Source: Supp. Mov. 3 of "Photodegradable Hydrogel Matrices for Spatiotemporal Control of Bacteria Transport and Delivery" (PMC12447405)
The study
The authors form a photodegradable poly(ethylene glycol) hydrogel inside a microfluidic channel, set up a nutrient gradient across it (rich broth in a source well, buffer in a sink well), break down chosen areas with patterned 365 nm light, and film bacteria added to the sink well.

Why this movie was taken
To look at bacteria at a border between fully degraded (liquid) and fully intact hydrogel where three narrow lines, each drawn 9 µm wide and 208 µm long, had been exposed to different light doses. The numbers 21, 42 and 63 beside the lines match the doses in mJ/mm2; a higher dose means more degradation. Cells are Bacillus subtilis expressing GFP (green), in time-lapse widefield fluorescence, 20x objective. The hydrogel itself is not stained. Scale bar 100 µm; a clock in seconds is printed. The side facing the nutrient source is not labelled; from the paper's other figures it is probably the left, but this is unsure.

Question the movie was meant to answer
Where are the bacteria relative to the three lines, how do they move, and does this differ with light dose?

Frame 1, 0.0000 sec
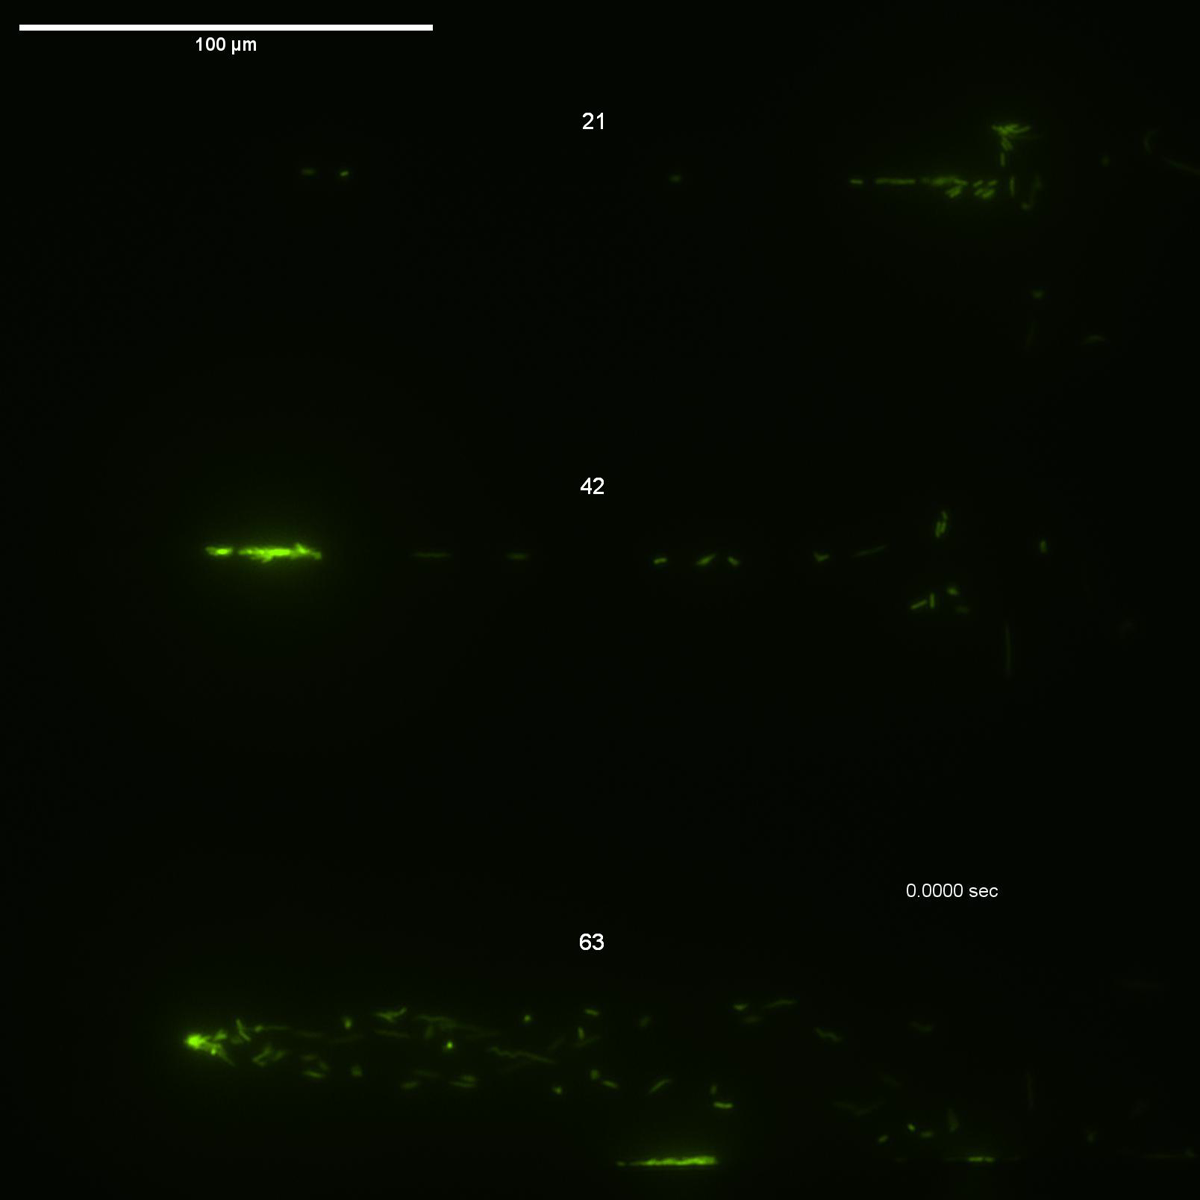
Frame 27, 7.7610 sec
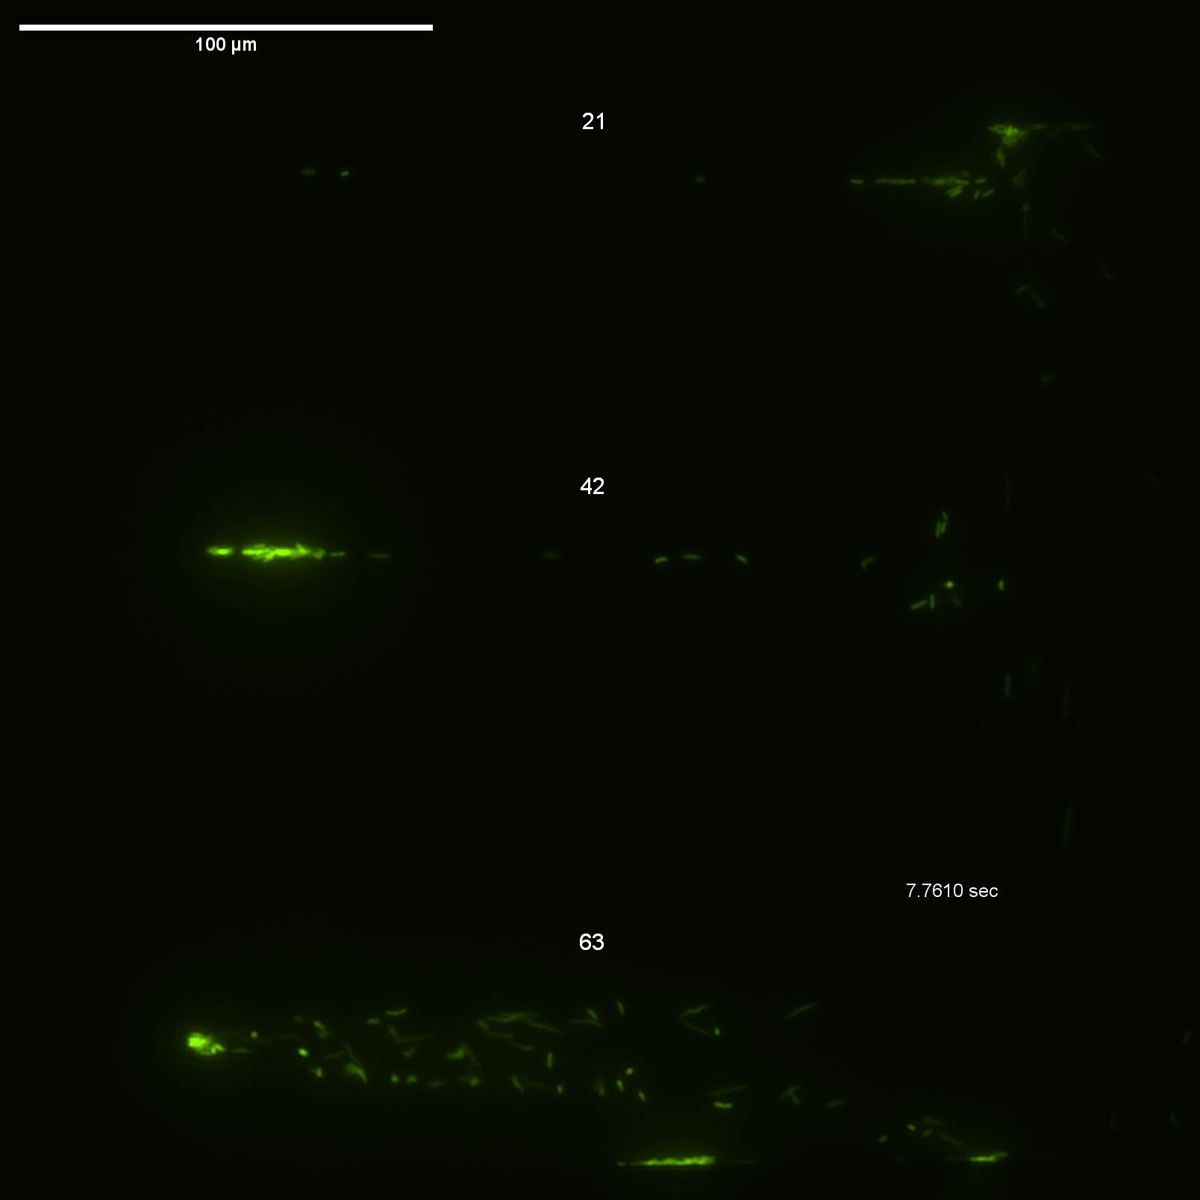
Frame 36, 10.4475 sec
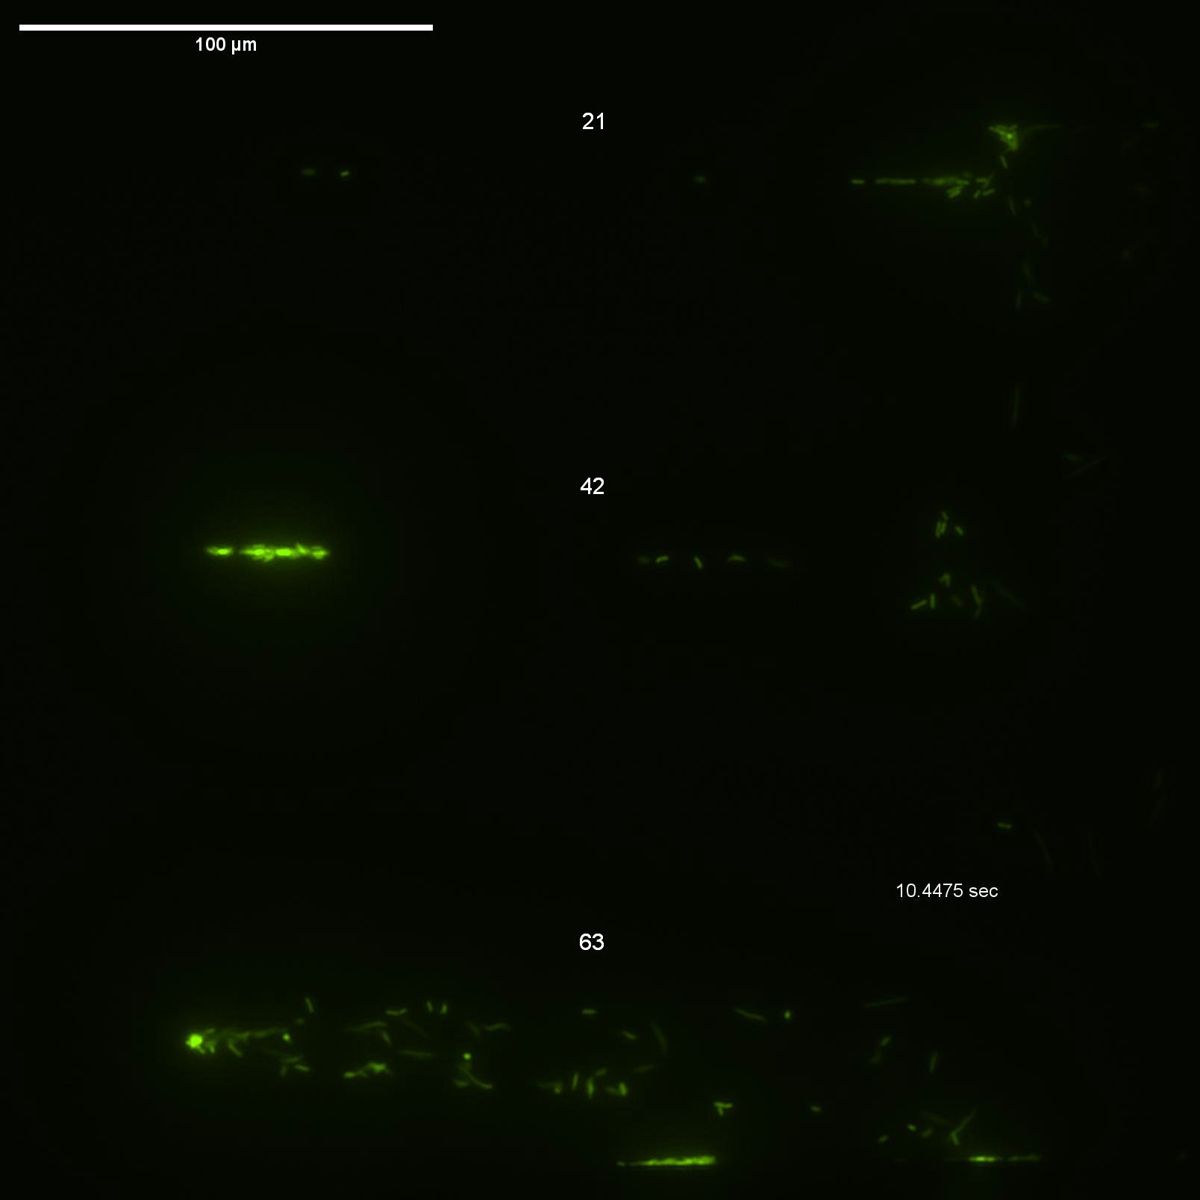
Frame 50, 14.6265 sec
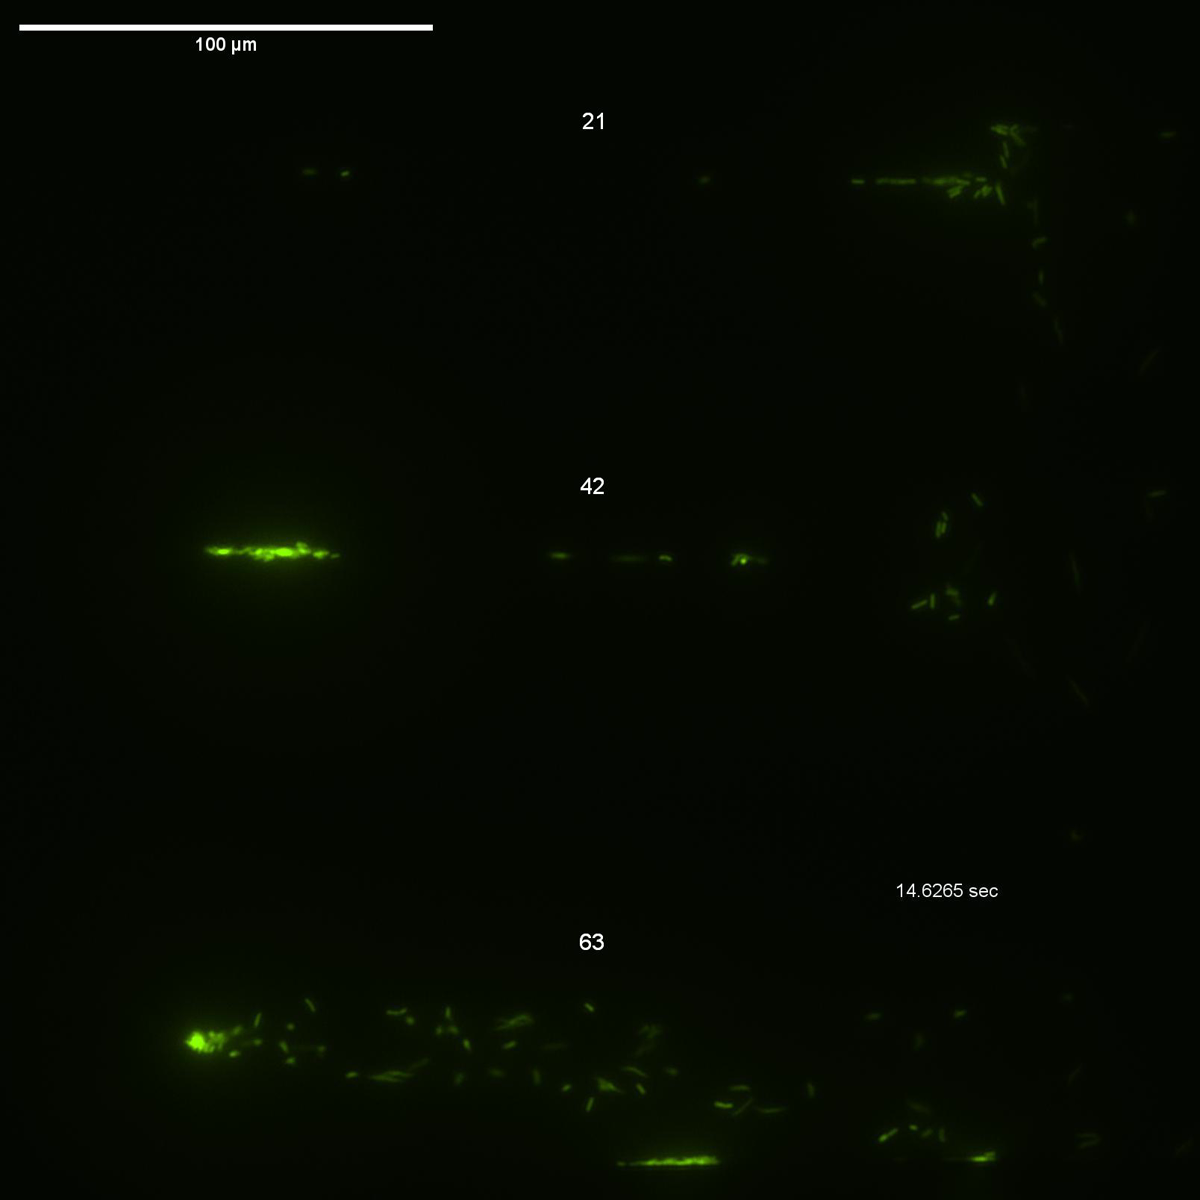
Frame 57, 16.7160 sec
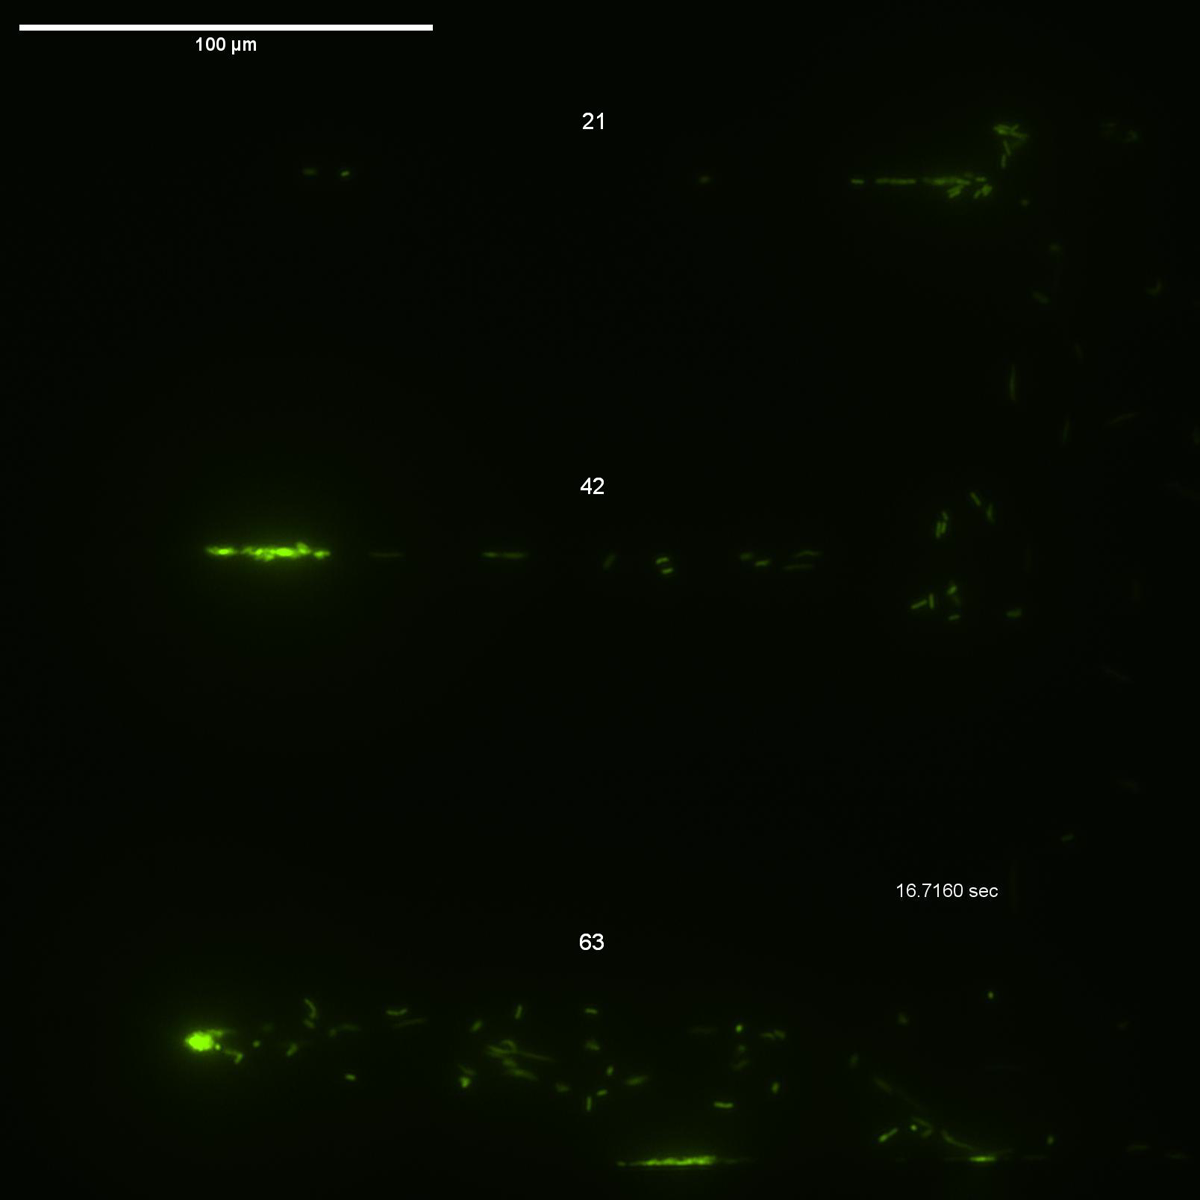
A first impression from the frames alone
Dense packing at the inner end does not rise steadily with dose: the middle dose holds the longest packed group. Seen: 21 has no packed group at its inner end. 42 has a bright group roughly 25-30 µm long from the first frame. 63 admits far more moving cells, yet its bright core starts small (about 11 µm²) and reaches only about 25 µm² by the end. Inference: a partly cut network may collect cells best, because it is soft enough to enter but restrictive enough to slow exit. The more degraded line lets most cells swim away again. This would make intermediate degradation a trap, not just a halfway point. Growth before filming, earlier entry or a chance founder could also give the 42 group.

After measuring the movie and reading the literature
Bacteria pack longest in the middle-dose line
In one film with one line per light dose, bacteria packed into the longest file at the blind end of the middle-dose line, but some cells there swam back out and the highest-dose line filled faster, so a narrow blind slot explains it better than a special trap set by dose, though this was not tested.

The tests that would decide the cause are missing: there is one line per dose in one movie, position is confounded with dose, and exit from the 63 line was not counted. What follows describes three lines, not a dose law.

The picture the first reader described is real. In the 42 line cells form a bright file against the blind end, 27.8 µm long at the start and 33.1 µm after a minute, growing at the side facing the liquid. In the 63 line the packed tip is shorter, though its area above one threshold grows from 26 to 48 µm2 while 42 goes from 60 to 67. The 21 line has no inner group. So 1 of 3 lines, the middle one, packs longest.

The trap reading is not supported. At 42 cells swim up, sit at the open edge and sometimes swim back; by eye about 16 inward and 7 outward crossings in a minute, while an automatic count found far fewer and was judged poor. Settled fluorescence rises about twice as fast at 63 as at 42, 63k against 33k per minute, although unevenly, with no gain in the middle third. Some evidence favours the trap: the total signal at the 63 tip falls sharply after about 45 s, so cells leave it too, and 42 still has more settled signal at the end. Both rises are too fast for division, so cells are arriving.

Slot geometry is simpler. Cell paths are 3.6-7.0 µm wide in the 42 mid-lane and 24-27 µm at 63. Stacking at a blind end would then give a file in one and a blob in the other; at 21 the file is at the mouth. A similar file, 17-20 µm long, lies where no line was drawn, on the channel side wall. It did not grow, and that the wall seam is unexposed and blind is inferred.

The paper's other experiments agree but use other shapes: cells collect at the impermeable end and few are immobilized inside partly degraded gel, and 10 h delivery rises with dose. Against my reading, brightfield Figure S6A, apparently another moment, still shows the longest file at 42, roughly 53 µm, and shape alone does not explain the greater signal there.

The paper prints this packing without counting or discussing it. Intermediate widths that hold swimming bacteria are known from rigid meandered channels. I rate this a modest example of blind-end packing.

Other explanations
1. Intermediate dose as a retention trap (first reader), about 15%. For: 42 has the most settled signal; its core barely moves; the 63 tip total drops sharply after about 45 s, so cells do leave 63. Against: cells also leave the 42 group's open end, about 16 inward and 7 outward crossings at x = 420 px in 60 s by eye. The automatic count disagrees and is poor: 6 in, 1 out at x = 410; 2 and 2 at 460; 0 and 2 at 500. The x = 410 ratio would favour retention. Both cores persist similarly (0.89 and 0.81). 63 gains more net. In wide strips about 1-3 cells are immobilized inside 4.2, 12.6 or 42 gel with no dose trend, against about 100 at the impermeable end (Fig 5B, n = 3). The needed comparison, exit rate at 42 against 63, was not made.
2. A clone grown in the 42 line before filming, about 10%. Settled signal rises 25% (42) and 120% (63) in about a minute, too fast for division, so gain in the film is arrival. Origin of the starting group unknown.
3. Measurement artefact, about 5%. The length and area order holds at every threshold tried in the 42-63 comparison except area above 150 at the end, where 63 (32.6) nearly equals 42 (35.8). Cells stacked in depth at 63 may be undercounted.
4. Position or chance, about 5%: in Fig S6A 21 lies near one side wall, 63 near the other, 42 central.

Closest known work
Nearest opened: PMC8092623 (passages): five swimming species in microchannels; in meandered channels the 10 µm middle width was hardest to pass, with more trapping than at 5 µm. Same: retention not monotonic with confinement. Differs: rigid meanders with corner traps, no gel, no nutrient gradient.
PMC12447405 (source, opened): same data; end accumulation and dose-dependent passage reported, line packing printed but not discussed.
PMC7214458 (passages): E. coli in tunnels, speed peaking near 2.3 µm width. Differs: single non-tumbling cells, no end packing.
PMC6502825 (passages): E. coli hop between transient traps in packed hydrogel grains. Differs: interior traps, no blind end.
PMC12205082 (not opened, abstract opening only): P. putida trapped in agar gels.
Left as new: only the description, from one film, of packed-file length across three degradation doses in blind gel lines. No paper found on this in 6 searches, one of which returned the source.

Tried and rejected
A check failed on an import. Region boxes in a check missed the 42, 21 and bottom groups, and in a check those for 21 and bottom were also wrong; not used. Lane widths near the 42 tip in a check are widened by haze; not used. The automatic gate count in a check missed most dim crossings visible in its own picture; its numbers are given under rivals and the eye count is rough. Cell numbers from fluorescence were dropped because single-cell brightness varied about 2.5-fold (2,289 to 5,835). No exit count at 63.

